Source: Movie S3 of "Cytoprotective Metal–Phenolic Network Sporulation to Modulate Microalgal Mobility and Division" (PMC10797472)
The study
The authors coat living single-celled microalgae with thin shells of a metal-phenolic network (MPN), made by mixing tannic acid with metal ions such as Fe3+. They test how the shell, and treatments intended to take it apart (acid or a chelator), affect the cells' viability, photosynthesis, division, movement and stress tolerance. The main species is Euglena gracilis, a microalga without a cell wall but with a thin, flexible pellicle.

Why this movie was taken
It belongs to the motility tests. It is understood to show E. gracilis given three MPN coating cycles (Eug@MPN3) and then acid-treated; the text links it to a time point of 1 h of acid treatment. The acid concentration for this movie is not stated (10 mM HCl was used in the division assay). Single-panel, colour transmitted-light microscopy of cells in liquid; no fluorescent marker is mentioned and the colours are not a reporter. No clock or scale bar is visible in the frames supplied; frame interval and scale are unknown. The match rests on the file's caption, as the frames carry no readable treatment label.

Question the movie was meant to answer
What is the motility of the coated cells after acid treatment, and does it differ from cell to cell?

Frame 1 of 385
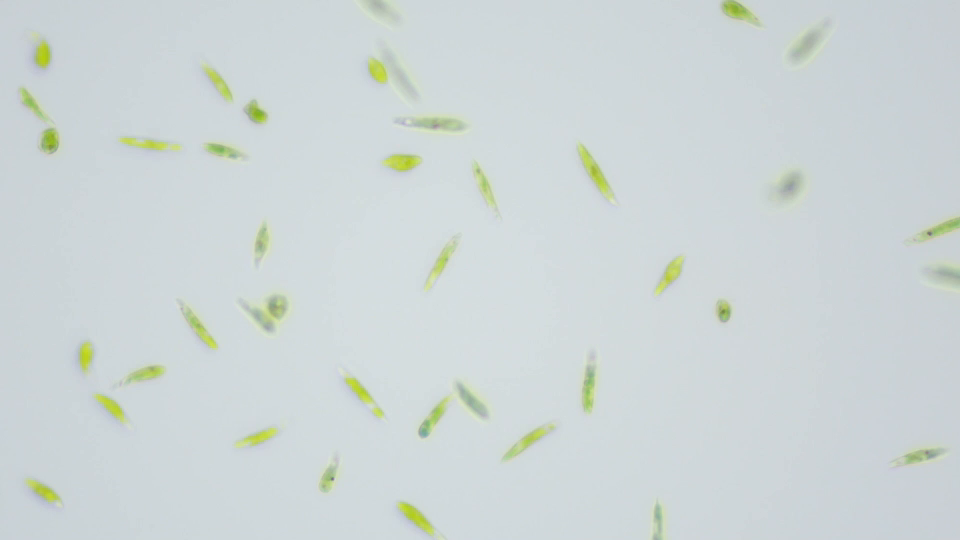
These are *Euglena gracilis* cells in liquid, after three MPN coating cycles and, according to the caption, acid treatment. Each cell is enclosed by a pellicle of interlocking protein strips beneath the plasma membrane, backed by microtubules. In untreated *Euglena*, one long flagellum emerging from the anterior pocket pulls the cell forward as it rolls, while sliding between pellicle strips lets the body bend, shorten or round up. An Fe-tannic acid shell could hinder both by stiffening the surface or trapping the flagellum; in the study's companion movie, cells with this shell and no acid are mostly round and stay in place. Acid protonates the phenol groups that hold the metal, so it should loosen the shell, though low pH may itself stress the cells. The movie asks whether motility returns, and in which cells.

Most cells here have the extended spindle shape of uncoated cells and pigmented chloroplasts, so they have not broadly lysed or bleached and their pellicles are probably no longer held round, but this does not prove viability. A few are short or rounded, which could reflect remaining shell, pellicle contraction, stress or an end-on view. Some contain darker patches or compact dark spots. Uncoated cells in the companion movie carry dark spots too, so these are probably cell contents or eyespots and not a sign of shell. Blurred cells lie at other depths. Flagella are not resolved, and one frame cannot show who is swimming.

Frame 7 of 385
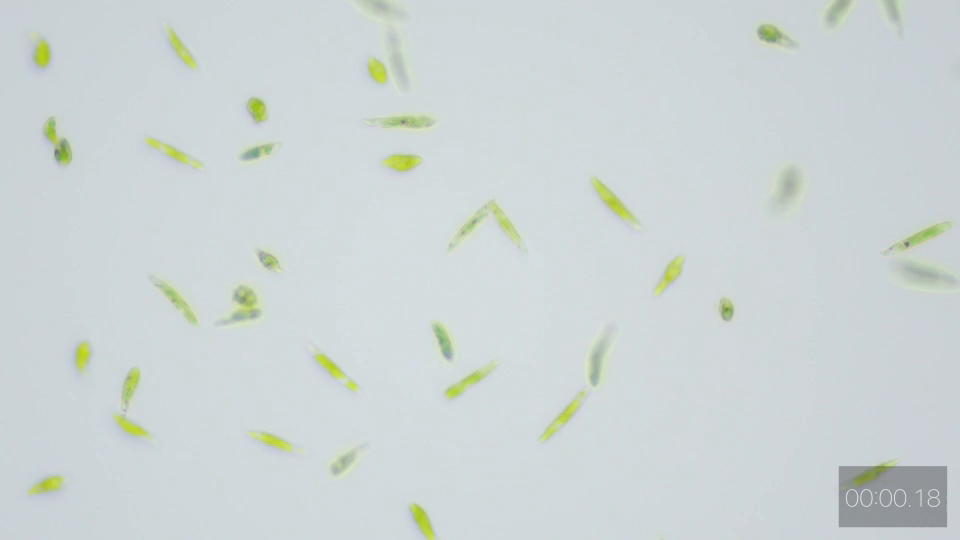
Many of these acid-treated cells are swimming, so the coating and acid have not abolished motility across the population. By the on-screen clock (0.18 s, possibly added in editing), several extended cells advance about half a body length or more along their long axis, which points to flagellar propulsion rather than drift. Others swing their body axis as they advance, or pivot almost in place, as expected if the flagellum drives rolling and turning. Some swimmers blur as they change depth.

Motility differs between neighbours: several short, plump cells and one spindle-shaped cell in mid-field barely move, while cells nearby travel in different directions, arguing against bulk flow. Shape alone therefore does not predict swimming. Dark contents do not either, as one dark-looking cell is among the fastest. The still cells may retain shell around the flagellum, be acid-stressed or stuck, or be pausing; this brief interval cannot distinguish these. In the study's companion movie, coated cells without acid hardly move, so swimming here fits release by acid, though these are not the same cells before and after.

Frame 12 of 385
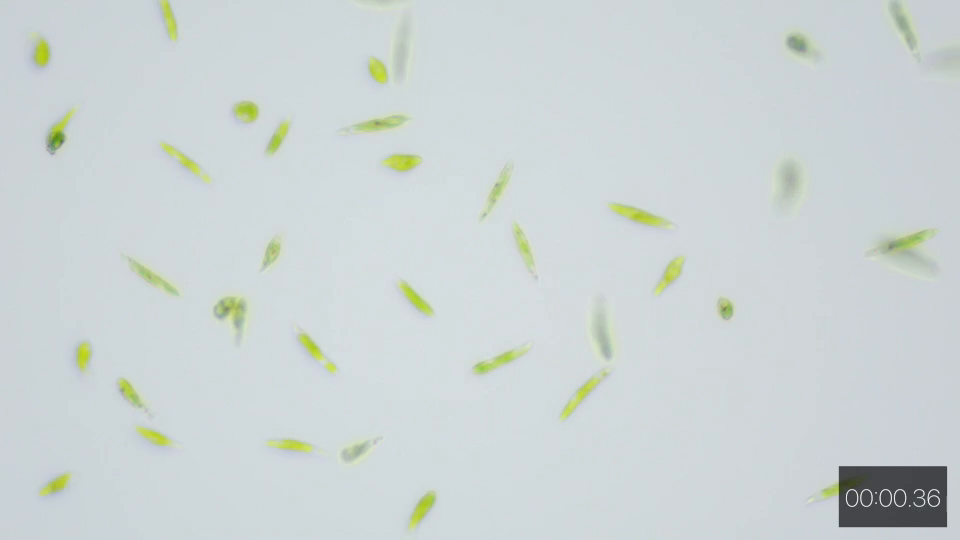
The swimmers keep their headings, and the split between motile and stationary cells persists. Several spindle cells advance again along their long axis by roughly a third to a full body length, and others swing that axis, which suggests their flagella are still beating and steering. Short plump cells in the upper and left field and the mid-field spindle cell have hardly moved since the last note, so a momentary pause is a little less likely, though the interval is still too short to separate shell, acid stress or adhesion.

Two dark-patched cells weaken the idea that such patches mark residual shell. One foreshortens into a compact dark body, probably tipping toward end-on, then re-extends on a new heading looking evenly pigmented; the other brightens as it swims. Rotation and focus probably explain much of the darkness, although thin shell could go unseen.

All cells briefly hold position together because some images repeat while the clock runs on, so these moments are not pauses in swimming and speeds should be read over longer steps.

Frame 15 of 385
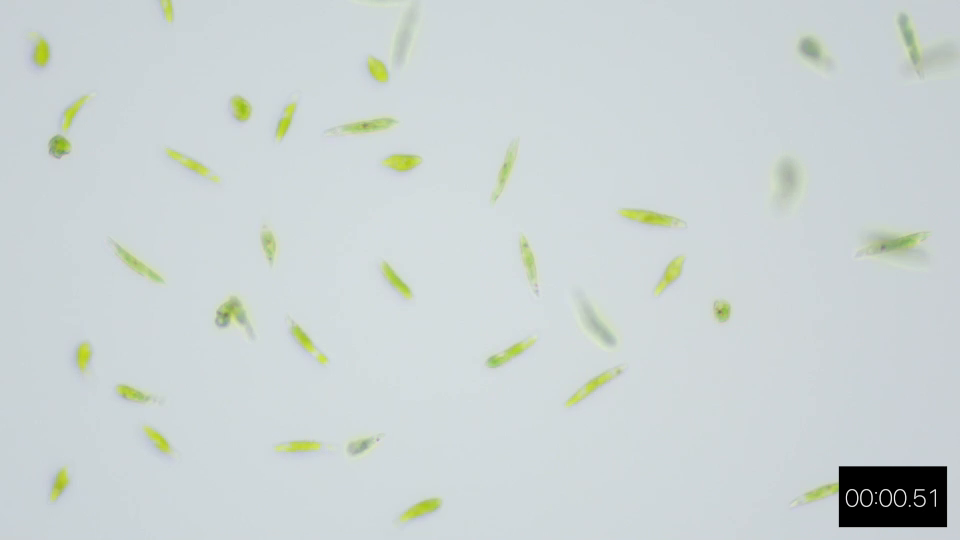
Motility now looks graded rather than all-or-none: some cells swim forward, some mainly turn, and some stay still. Several spindle cells advance along their long axis, mostly by about a fifth to half a body length in a single step, while several cells near the lower and left edges swing by tens of degrees with little net travel. The turners' flagella are probably beating, with the cells steering, following a tight helical path or held at one end. Shell remnants or adhesion could tether them, but normal reorientation would look the same.

A rounded cell on the right shifts its dark internal spot and outline while barely moving, so it is probably rolling near end-on or changing shape; a round profile need not mean paralysis. Near the upper left, a dark-headed, tailed form resolves into a spindle cell and a separate compact dark cell, so its appearance came from overlap, not a patch on one cell. Three plump cells in the upper and left field and the mid-field spindle cell remain fixed.

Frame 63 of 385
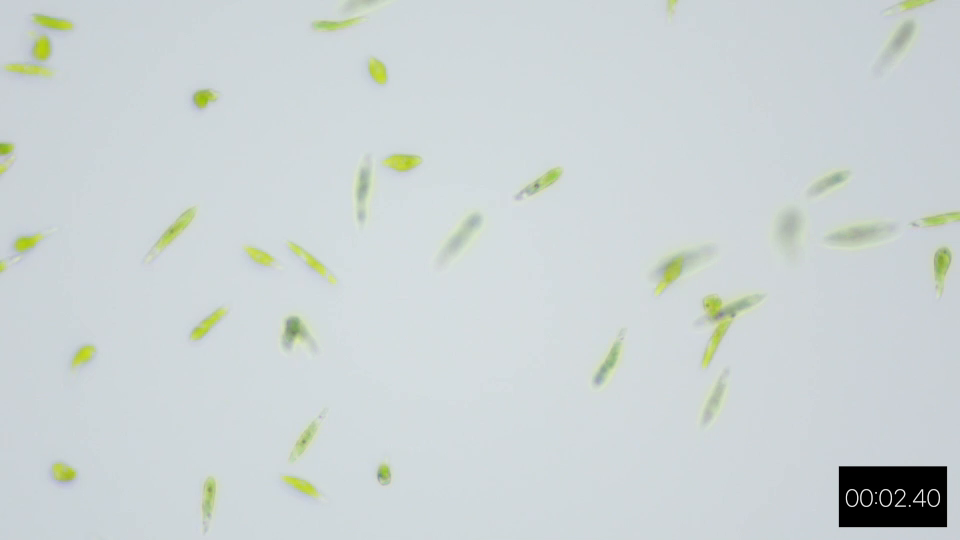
Motile and stationary cells have now separated clearly: over about 1.9 s by the clock, many spindle cells swim far enough to rearrange the field, while two plump cells in the upper field and the mid-field spindle cell keep their places. A brief pause is now less likely for those three, so adhesion, retained shell or loss of flagellar drive are stronger candidates. The plump left-edge cell and the lower-left cell turn or foreshorten almost on the spot, so they are better called tethered or weakly driven than fixed.

Rounded cells also differ: one in the upper left shifts slowly sideways, while an elongated turner in the lower field becomes compact and dark, then stays put, through tipping end-on or pellicle contraction.

The dark, overlapping cells in the left-centre field travel together and end as a V-shaped pair. Sticky shell remnants might join them, but late longitudinal division or chance overlap could look similar. On the right, a dark blur sharpens into an evenly pigmented, pear-shaped cell, again suggesting focus rather than coating.

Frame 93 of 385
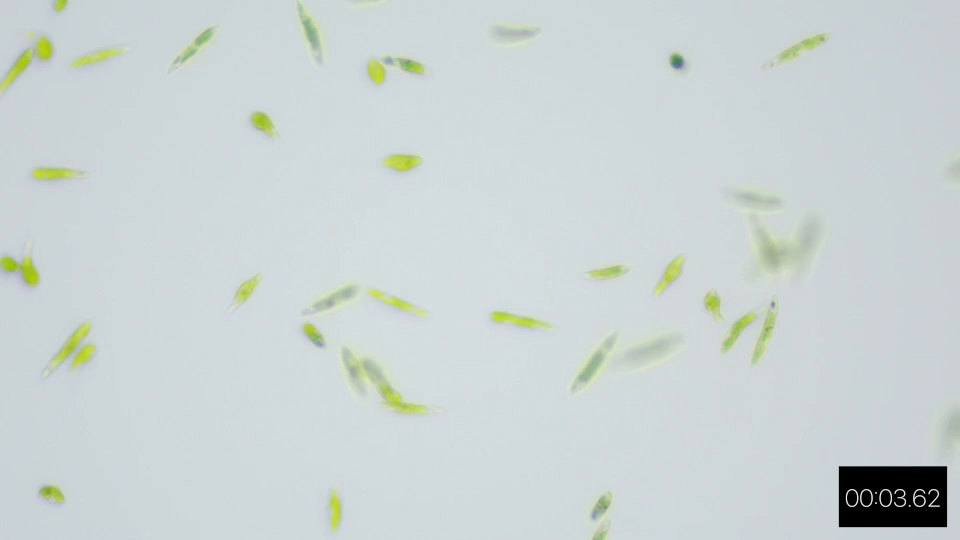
The swimmers are reorienting quickly, which helps explain the compact dark bodies. A centre-field cell shrinks to a dark spot, re-extends within about 0.2 s and leaves on a new heading. The lower-field compact cell also lengthens and swims off, so the last note's "stays put" was only a pause. Near the top, another spindle cell has just become a dark disc. Tipping end-on, with light passing through the cell's full length, is likelier than pellicle contraction, which usually takes longer, or residual shell.

One cell, however, really does change shape. The rounded cell on the right that has kept its place since the start draws out into a pear, about a third longer and a fifth narrower than at the last note. A cell merely tipping out of end-on view would lengthen without thinning, so its pellicle is probably relaxing and extending a narrow end.

Two plump upper-field cells and the mid-field spindle cell still hold position, as does a plump lower-left cell. Swimmers pass beside or across several without displacing them, consistent with adhesion, though they may lie at different depths. The upper-left rounded cell creeps about a body length or more, so it is weakly motile.

The V-shaped pair still travels together, making chance overlap less likely; sticking and late division remain possible.

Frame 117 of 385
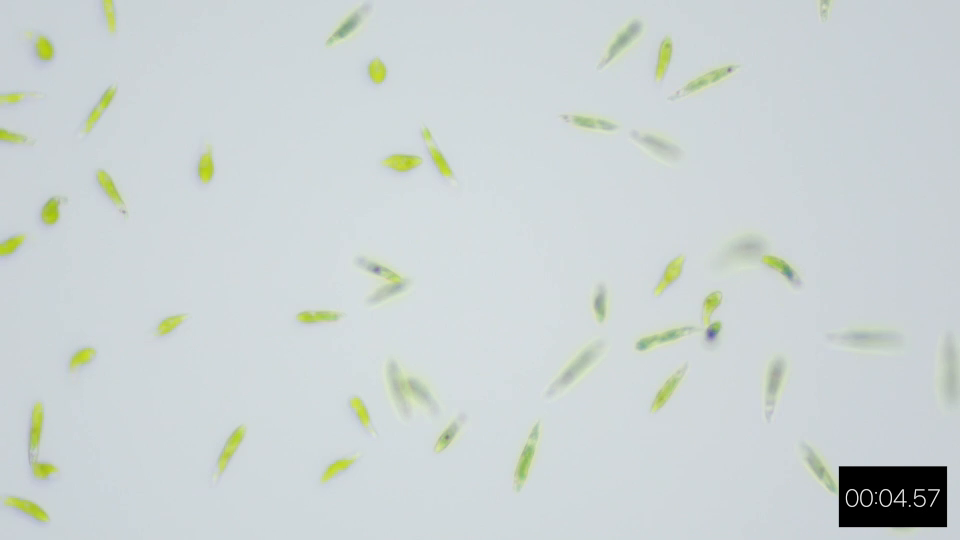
The acid-treated swimmers can still bend sharply and steer. One cell on the right arches its body and swings its heading by more than 90° within about half a second, and it visibly curves as it turns. Probably its flagellum drives the turn while the pellicle flexes, so if any shell remains on this cell, it does not hold the body rigid.

The dark disc near the top lengthens into a spindle by about 0.3 s, supporting the end-on reading. Another spindle becomes a compact dark body beside the pear-shaped cell, probably by the same tipping.

That pear-shaped cell keeps its place, yet its narrow end bends and swings, so it is not inert; adhesion with pellicle movement or rolling would fit. The two plump upper cells, mid-field spindle and plump lower-left cell remain in place, while the upper-left rounded cell creeps on by another body length or more.

Two right-hand swimmers cross and part cleanly, so contact alone does not bind cells. The V-shaped pair still drifts together, leaving its attachment unresolved.

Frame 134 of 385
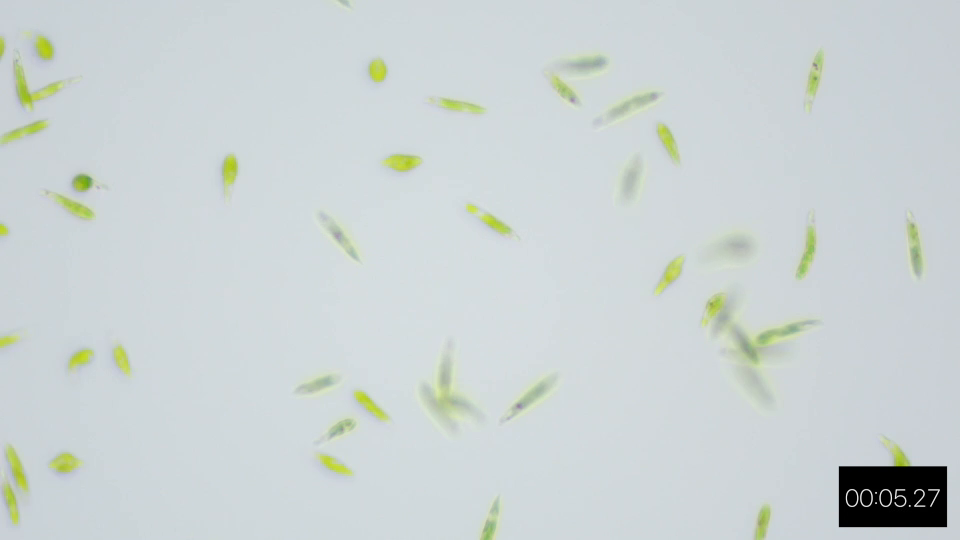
The acid-treated swimmers are passing freely through each other's paths, but the V-shaped pair stays joined. A third cell swims across the pair and leaves on its own heading as a lone spindle, while the two blurred cells keep the same angle and contact point as they travel on toward the lower field. Staying together for about 5 s, while a crossing swimmer separates within a fraction of a second, makes chance overlap unlikely. Late longitudinal division or sticking would fit better. Several swimmers also converge beside the pear-shaped cell and start to fan out again, so any shell remaining on those cells does not glue them together.

The dark body beside the pear-shaped cell lengthens within about 0.15 s, and another near the top shortens and re-extends similarly fast, further favouring end-on tipping. The creeping upper-left cell swings its narrow end through roughly 180°, so its weak progress does not mean it cannot turn; probably its flagellum still beats but drives little forward travel.

The two plump upper cells, mid-field spindle and plump lower-left cell still hold position. Their immobility remains unexplained, with adhesion, retained shell and acid injury all possible.

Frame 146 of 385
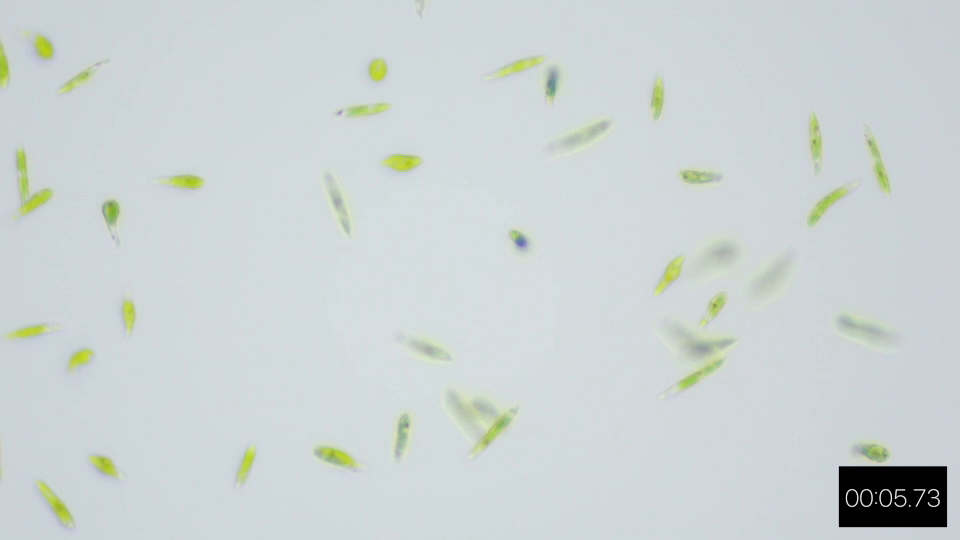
The acid-treated swimmers keep steering through three dimensions, and depth changes now explain much of the darkness. In the right-hand field, one blurred, grey cell swims up into focus and proves evenly pigmented, while a sharply seen neighbour travels about a body length and fades to grey. A centre-field swimmer tips into a compact dark body within about 0.3 s, so grey or dark cells should not be read as shell-coated.

A right-hand swimmer turns by roughly 45° and its bow flips from one side to the other. A bent body rolling about its axis, or active pellicle flexing, would fit; either would mean its propulsion still works.

Plump cells differ too: one near the lower-left edge moves about a body length, as does the weakly motile upper-left cell while turning, whereas another plump lower-left cell stays put. The two plump upper cells, the stationary spindle and the pear-shaped cell also remain in place, cause unresolved.

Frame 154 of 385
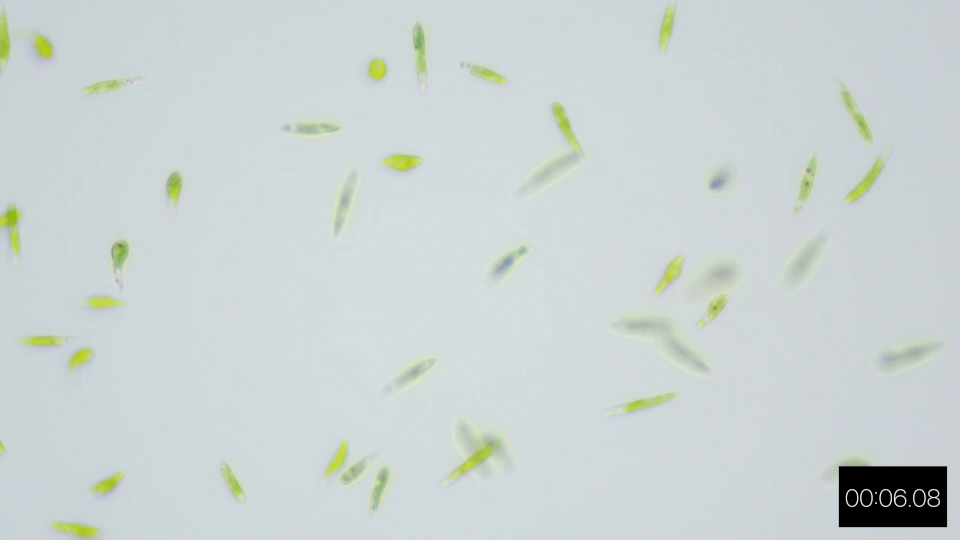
The acid-treated swimmers are still steering through depth. The compact dark cell in mid-field lengthens into a spindle within 0.35 s, while a right-hand spindle shrinks into a compact dark body. Such quick changes in both directions fit tipping toward and away from end-on better than shell loss or pellicle contraction. A blurred right-hand cell also swings about 40° and advances roughly half a body length, so its flagellum is probably still driving it.

In the lower field, what looked like one plump, dark-ended cell separates into two spindles, so overlap can mimic both a rounded shape and a coating patch. A tailed cell on the left travels about a body length toward its narrow end. Uncoated cells in the study's companion movie also mostly swim with the paler, narrower end in front, so this is probably ordinary anterior-first swimming, although the flagellum is unresolved.

The two plump upper cells, stationary spindle, pear-shaped cell and one plump lower-left cell remain in place, so the split in motility persists.

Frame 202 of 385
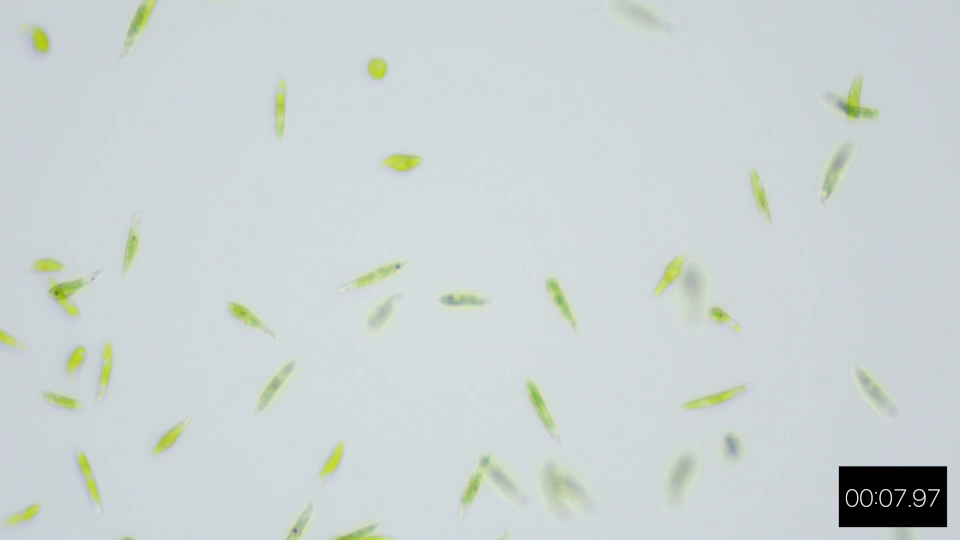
The acid-treated swimmers keep propelling themselves while some neighbours remain anchored. Several centre and lower-field cells travel with a narrow, pale tip in front, one carrying a dark spot there. The leading tip is probably the anterior, with its clear reservoir and eyespot, which other work places there [PMC8537169].

The upper-left cell I called weakly motile now makes steady progress, about three body lengths in 1.9 s, and looks more elongated. Rolling or pellicle relaxation could explain the shape; either way, weak motility was not fixed. The reverse also occurs: a lower-field spindle that earlier swung its axis by tens of degrees now keeps one heading and place.

One plump upper cell has gone from oval to almost round without moving, about a quarter shorter but a fifth wider than at the start. Tipping would shorten it without widening it, so slow pellicle contraction fits better.

The pear-shaped cell swings its narrow end by roughly 90° or more while its blunt end hardly moves, so it seems tethered there and still active. The other plump upper cell, stationary spindle and plump lower-left cell hold position. The V-shaped pair, now well out of focus, still travels as one at nearly a body length per second while swimmers cross it; late division or attachment could explain this.

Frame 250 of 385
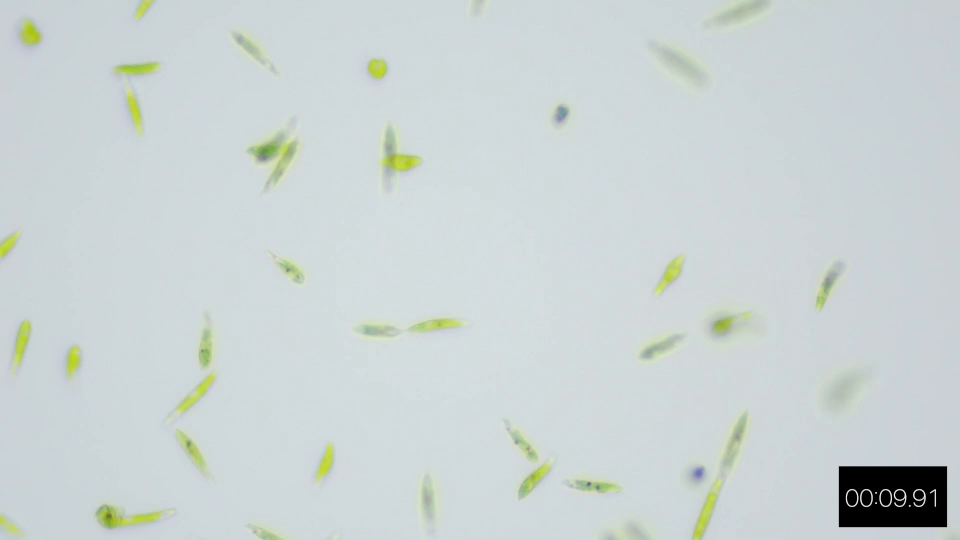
The acid-treated swimmers still steer and probably swim anterior-first. A right-hand spindle advances about a body length with its pale tip leading, and a dark spot then shows at that tip. An eyespot beside the clear reservoir would fit, although the flagellum remains unresolved. A blurred upper-field cell tips into a compact dark body within 0.35 s.

The pear-shaped cell swings its narrow end by about 60° around a nearly fixed blunt end, strengthening the case for a tethered but active cell. Its new dark halo comes mainly from a blurred neighbour drifting behind it.

A lower-left cell stays rounded for over a second and ends looking curled, longer than the usual end-on tipping, so pellicle contraction is plausible here.

The two plump upper cells, stationary spindle and plump lower-left cell remain in place, as does the lower-field spindle. Swimmers cross several without displacing them, so adhesion or separate depths remain possible. The V-shaped pair reaches the lower edge still joined, nearly 10 s into the movie, so chance overlap can be largely set aside; division and sticking cannot be separated here.

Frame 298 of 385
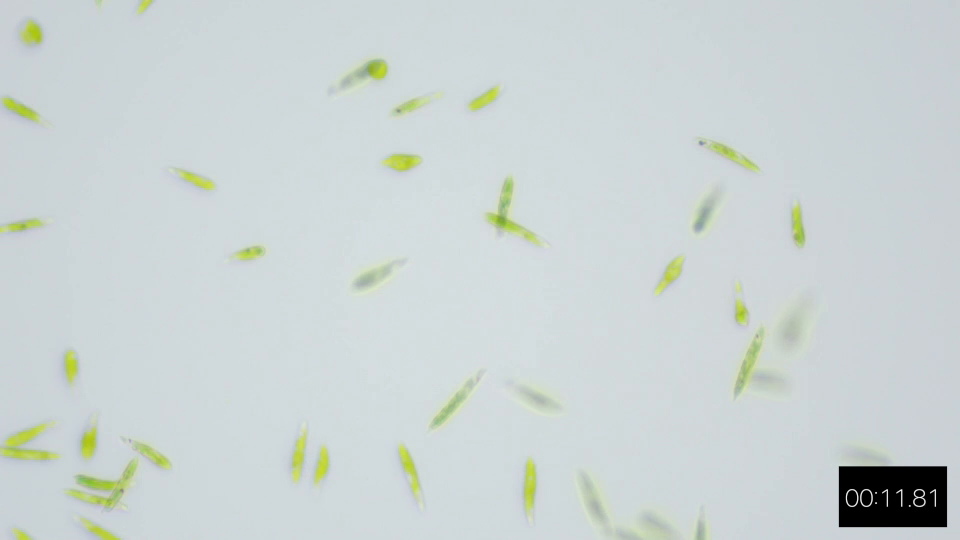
The acid-treated swimmers keep up directed propulsion, mostly with the pale, narrow end in front. An upper-right spindle swims for over a second with a dark spot near its leading tip, as expected for an eyespot at the anterior. An upper-field spindle covers roughly three body lengths in 1.9 s with its pale, narrow tip leading and its dark spot trailing. Uncoated cells in the companion movie often swim the same way, with dark spots toward the blunt rear, so this spot is probably another inclusion and not the eyespot. Spot position alone is therefore a poor guide to polarity, and backward swimming need not be invoked.

The pear-shaped cell swings its narrow end by roughly 70° within 0.3 s, then largely holds that heading; its blunt end shifts by about half a body length, so the tether I proposed is loose or slipped. Its halo disappears as the blurred neighbour drifts away.

The two plump upper cells, stationary spindle, plump lower-left cell and lower-field spindle still stay put. Swimmers gather in the lower-left field but keep rearranging, which favours crossing paths over clumping.

